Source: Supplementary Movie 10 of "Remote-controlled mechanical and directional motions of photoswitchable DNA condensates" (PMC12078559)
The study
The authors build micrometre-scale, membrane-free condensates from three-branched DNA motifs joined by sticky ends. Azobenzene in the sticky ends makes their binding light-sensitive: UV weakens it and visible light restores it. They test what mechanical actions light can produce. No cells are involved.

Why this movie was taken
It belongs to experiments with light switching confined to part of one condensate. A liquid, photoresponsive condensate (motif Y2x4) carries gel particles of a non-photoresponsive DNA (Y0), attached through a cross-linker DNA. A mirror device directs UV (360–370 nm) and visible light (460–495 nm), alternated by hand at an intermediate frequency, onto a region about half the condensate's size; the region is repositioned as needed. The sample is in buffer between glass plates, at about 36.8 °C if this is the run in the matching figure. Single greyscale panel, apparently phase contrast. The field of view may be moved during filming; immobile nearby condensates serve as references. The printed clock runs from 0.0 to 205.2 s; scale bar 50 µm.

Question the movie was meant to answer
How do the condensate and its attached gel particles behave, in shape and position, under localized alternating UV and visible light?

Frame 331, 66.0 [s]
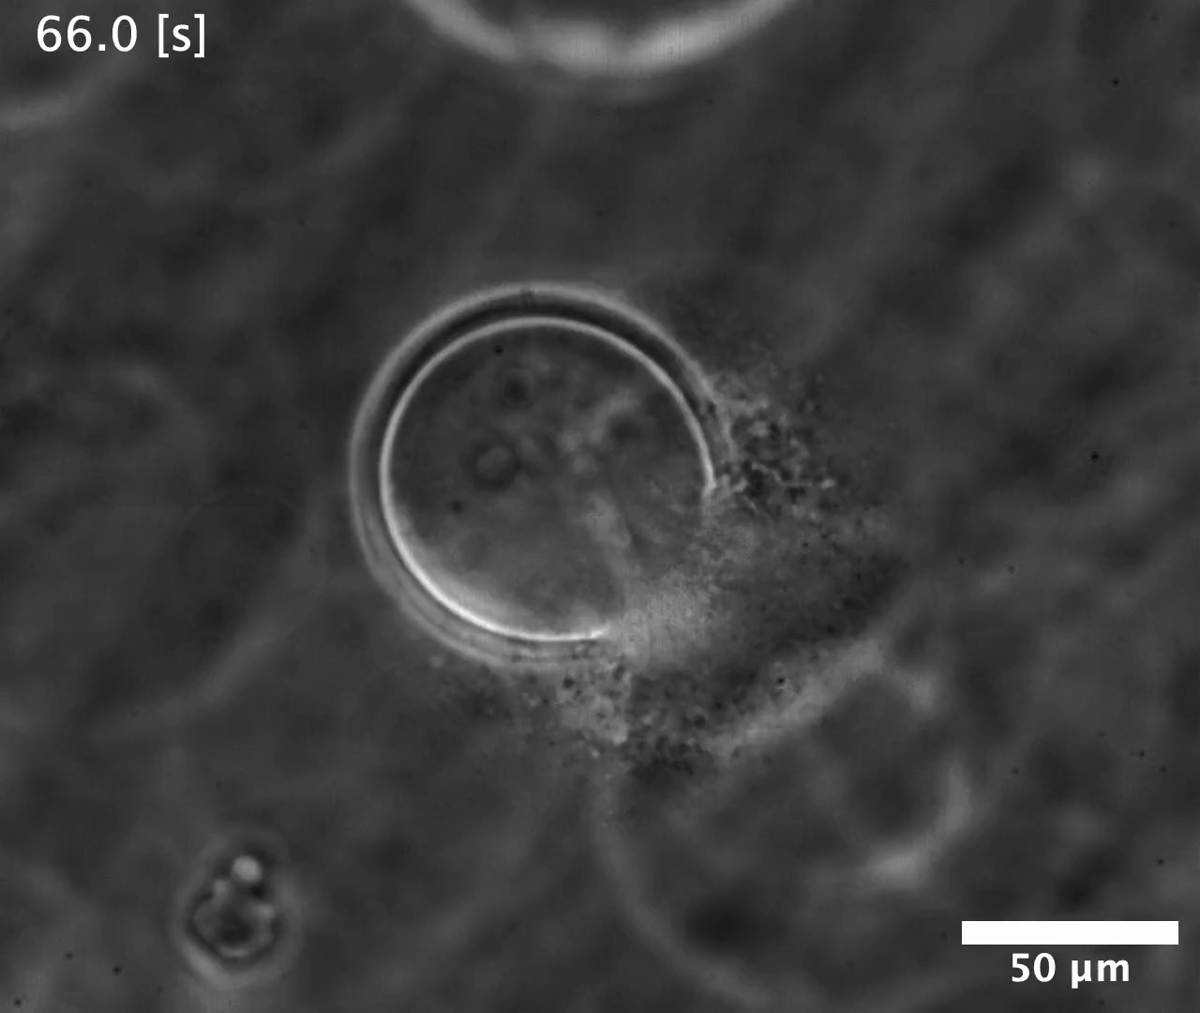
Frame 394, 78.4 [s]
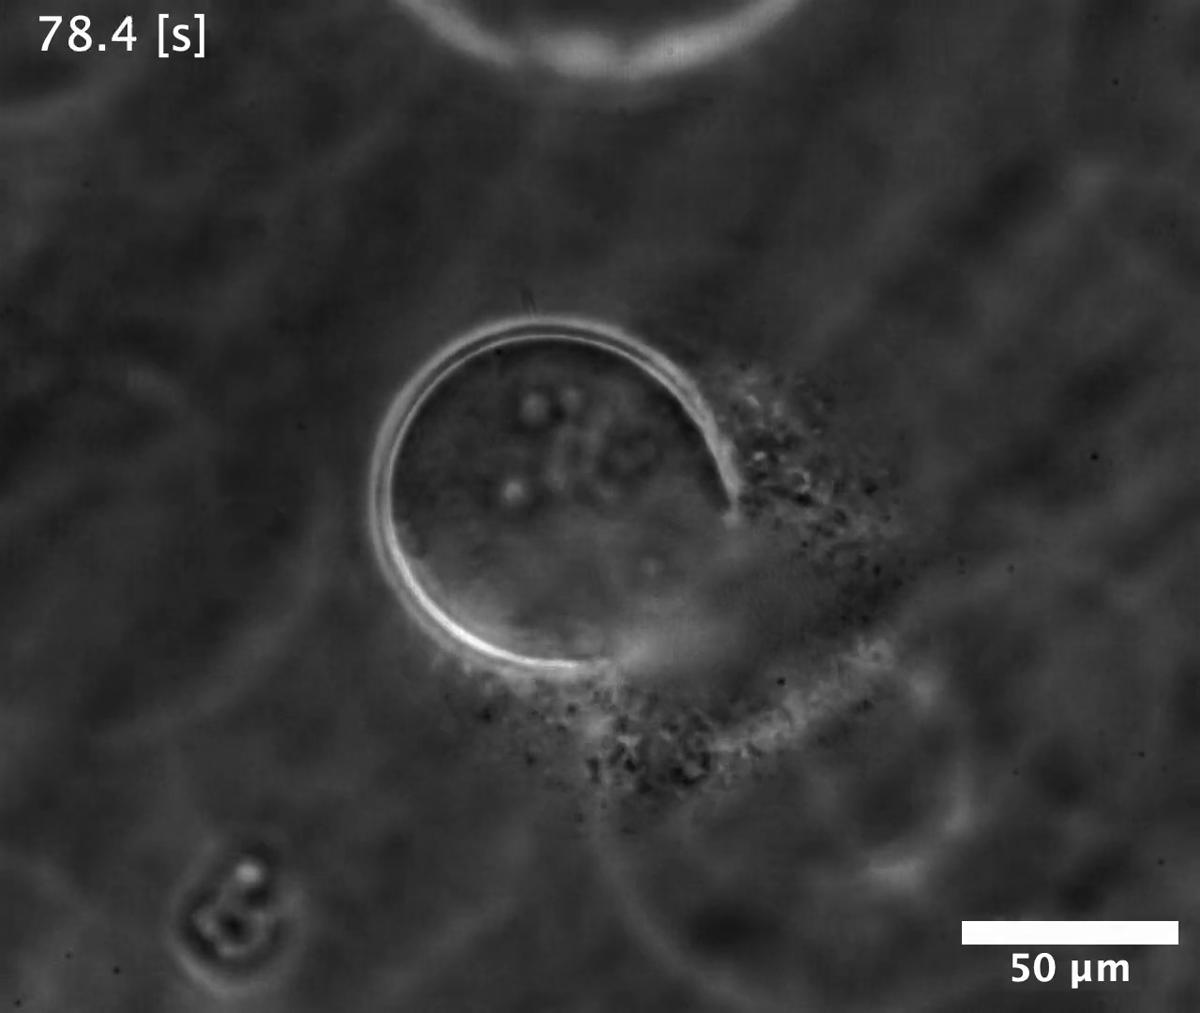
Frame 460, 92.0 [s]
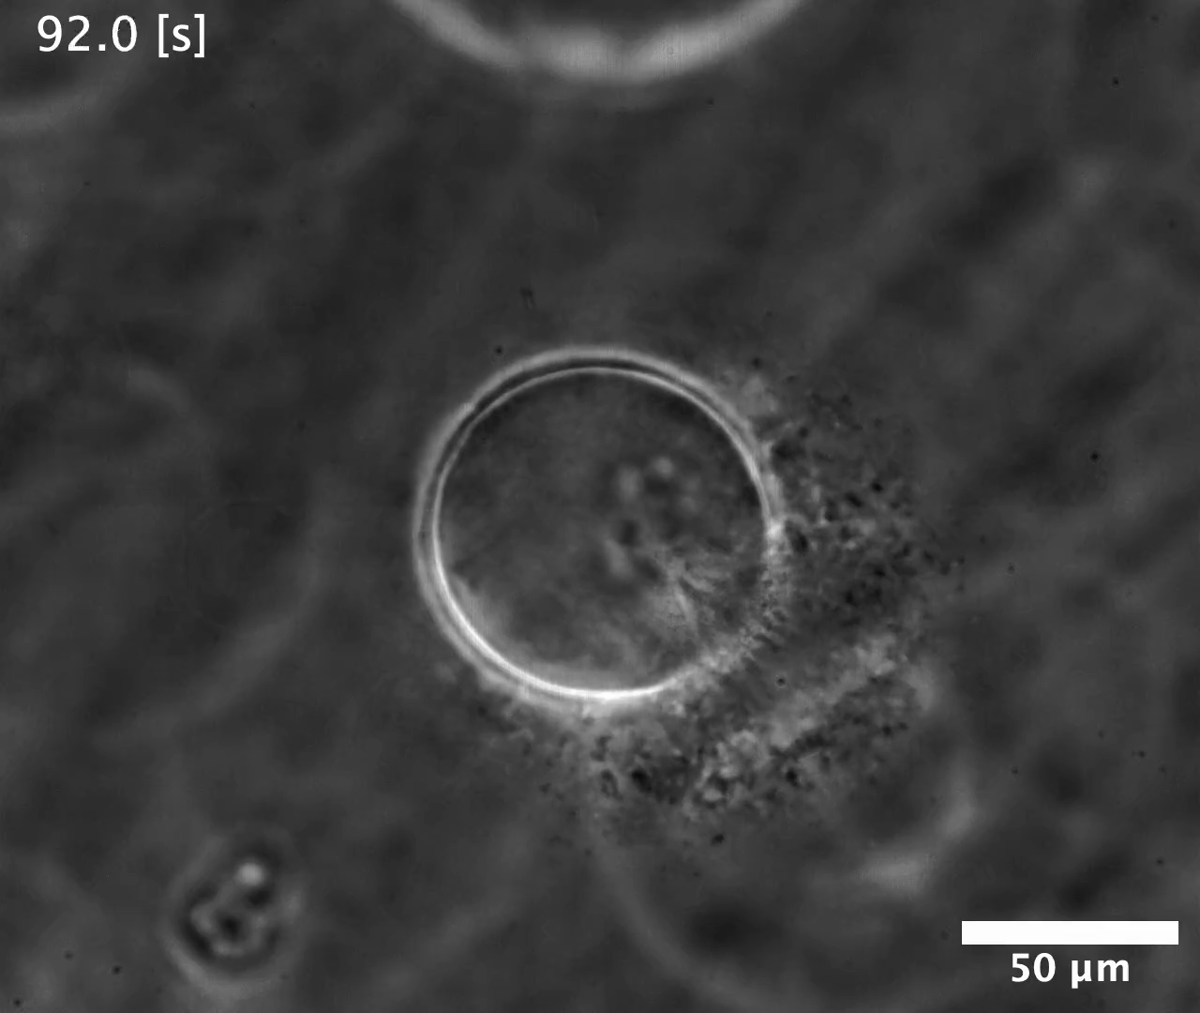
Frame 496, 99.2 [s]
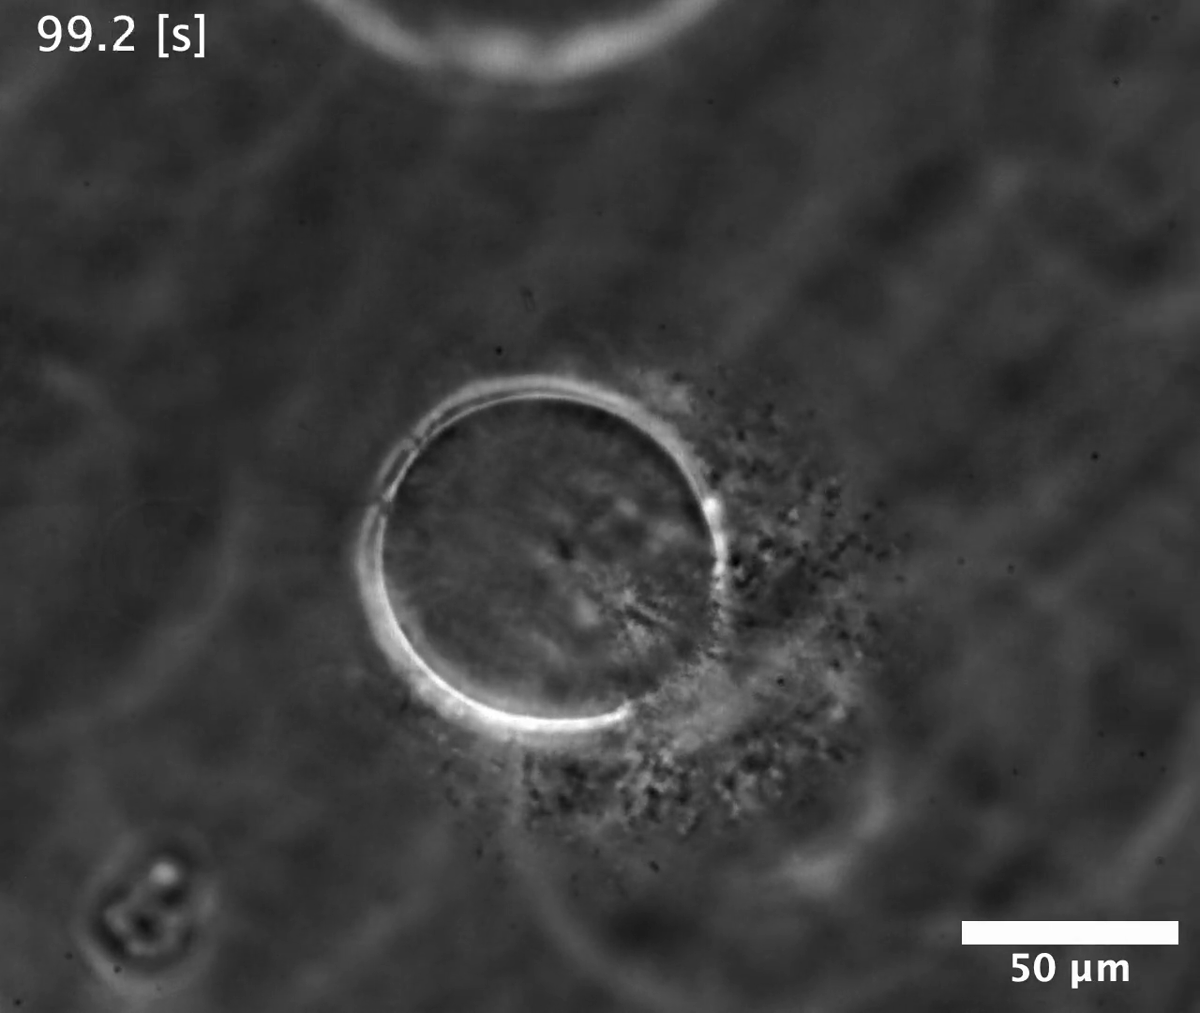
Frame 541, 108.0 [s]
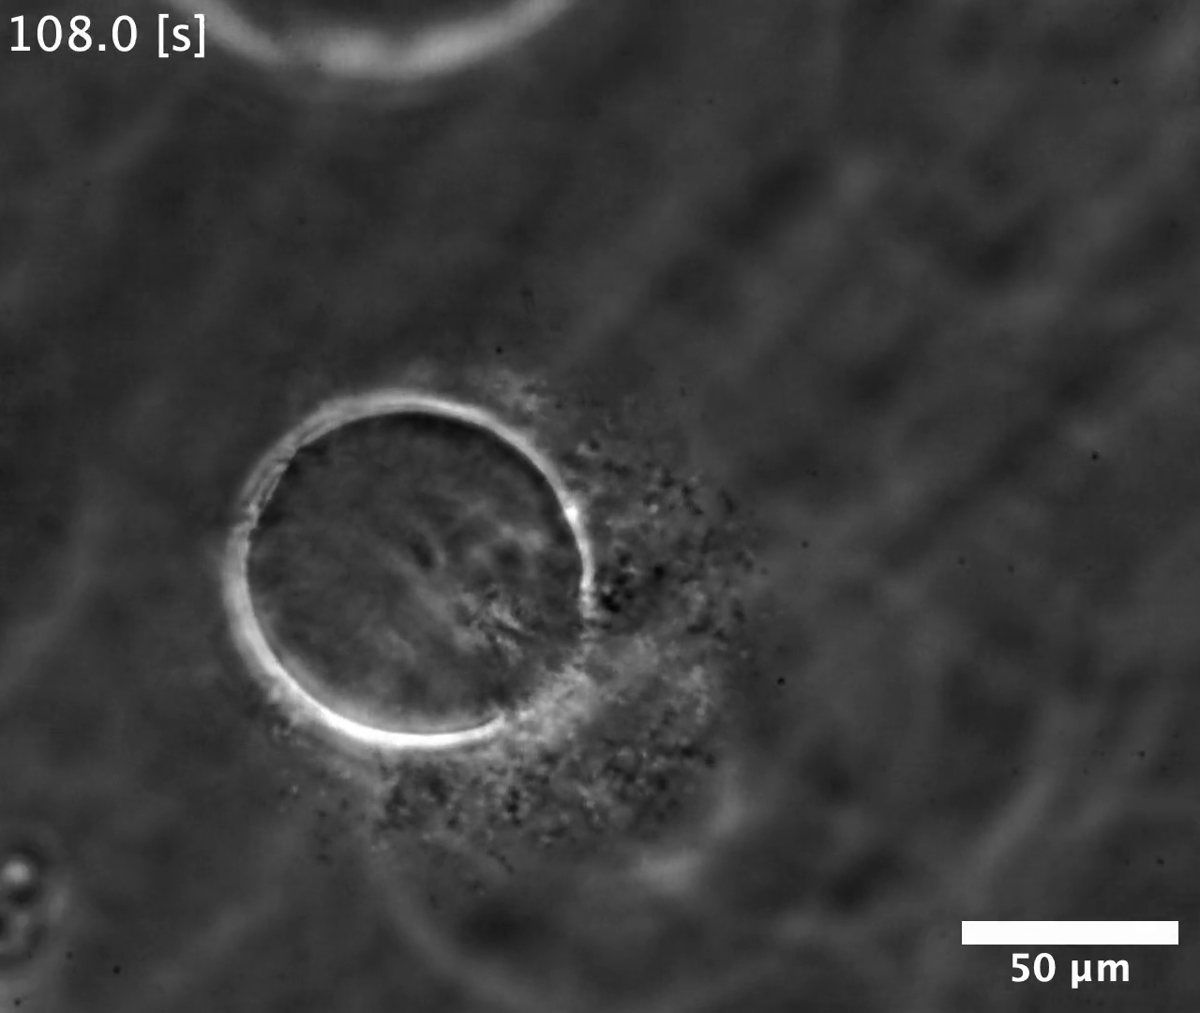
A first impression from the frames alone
Cargo-like bodies run ahead of the droplet that carries them, and their direction tests the drive. Seen (earlier notes): the two clearest round bodies travel about 24 µm from 83.2 to 92.0 s while the intact rim travels 13–14 µm. They keep outpacing the rim to 99.2 s and nearly stop when the droplet does. Established: in a free Marangoni swimmer the surface flows toward high tension, the drop moves toward low tension, and the interior return flow runs along the direction of travel. Inference: if the bodies ride on the surface, forward surface flow with forward travel has the wrong sign for simple Marangoni swimming and favours a contracting network or traction on glass or grains. If they lie deep inside, they could mark the return flow of a swimmer heading toward a low-tension patch. Their height therefore separates mechanisms that the midplane view cannot. It also means that cargo is delivered to the front, not towed at the rear.

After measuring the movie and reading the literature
Cargo rides over the rolling DNA droplet
In one movie, two gel grains on a light-driven DNA droplet travelled about twice as far as the droplet over ten seconds, from its rear half towards its front, which the authors already describe as the droplet rolling.

What cannot be tested comes first. The reader's argument depends on how high the bodies sit in the droplet, and a single focal plane does not give that. So rolling is inferred, and what drives it is open.

The movement itself is real. A liquid DNA droplet about 75 µm wide is opened and closed by light at its front and creeps that way with grains of gel. Measured from the intact rim, with the stage steady to 2 px, the centre moves 14.1 µm between 82 and 92 s. Both tracked bodies, 2 of 2 in this one movie, move 27-28 µm. The rear rim alone gives 14.9 µm. Just before the flash, with the front open, the bodies move no more than 1.4 µm. One clause fails: droplet and body B go on moving, by 8 and 12 µm, up to 104 s. B's position near 92 s is doubtful, but its speed on either side agrees.

Rolling is the simplest account. The bodies appear to start as dark, sharp grains at the rear rim and become bright and blurred further in, with little sideways drift. If they are at the surface, their arc is 0.96-1.11 of that for rolling without slip after the flash, but the error ranges are wide. The two bodies later disagree, 0.55 against 1.21, so the droplet does not turn as a rigid ball. Deep forward flow, or material drawn into the recondensing front, is not excluded.

The source paper already says this: cargo carried more than 100 µm against 70 µm for the droplet, with 'significant three-dimensional rolling', and Fig. 7j shows cargo at the rear and later in the front half. It adds that any explanation must account for rolling. Supplementary Fig. 11 plots displacements, not rotation.

I looked for something further: early on, arc exceeds net travel by 2.5-2.9 in both bodies. That does not hold up well. The droplet recoils 8.4 µm in the same period; against its gross forward path the ratio is about 1.4-1.5, and some error ranges reach 1. I keep it only as a weak lead.

It does not repeat in the other movies opened (0 of 2). In Movie 8 I could not see the reported rolling, and one grain stays on the rear rim for over a minute. In Movie 9, a different swimming mode, cargo stays at the rear. Rolling droplets and slip ratios are known with magnetic or gravity drive.

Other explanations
1. Forward interior return flow of a Marangoni swimmer, bodies deep (~12%). For: right direction for a deep interior. Against: bodies seem to start on the rear limb and change focus as surface points would. Not excluded; needs height.
2. Material drawn forward into a dissolving and recondensing front without rotation (~10%). For: the front is opened and closed by light and grains gather there. Against: fitted radius stays about 160-164 px in frames 401-481. May coexist with rolling.
3. Stage shift, defocus or rim mis-fit (<3%): shift no more than 2 px, null window 1.2-1.4 µm, excess about 13-14 µm; rear rim alone agrees.
Not used as evidence: streaks moving backward in the droplet frame at -0.7 to -1.1 px/frame fit a static floor side of a roll, but static out-of-focus background gives nearly the same.

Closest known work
Nearest: PMC12078559 (source, opened), the same clip, same cargo-ahead distances, rolling named. Left as new: only a time-resolved ratio of arc to centre travel for two bodies, with wide errors.
PMC12407311 (opened): magnetically rolled oil droplets, slipping coefficient V/(R*2*pi*f); same measure, imposed rotation.
PMC7567596 (opened): gravity-driven capillary droplets, tracer speeds far above droplet speed; different drive and scale.
PMC10979485 (opened): photo-Marangoni droplets with tracer-mapped flow; surfactant, no dissolving front.
PMC10275875 (abstract only): DNA nanostar droplets moved by vacuole bursting; no rolling.

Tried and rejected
My earlier claim that early over-rotation probably shows active surface traction was withdrawn: the recoil and error test cuts it to about 1.4-1.5 on gross path, with ranges near 1. Two circle fits failed and were replaced; fits fail after frame 521. A dropped after frame 481. Band-wise lag correlation gave mixed signs and was not used. Movie 8 kymograph gave no rolling rate. Frame 416 is saturated.

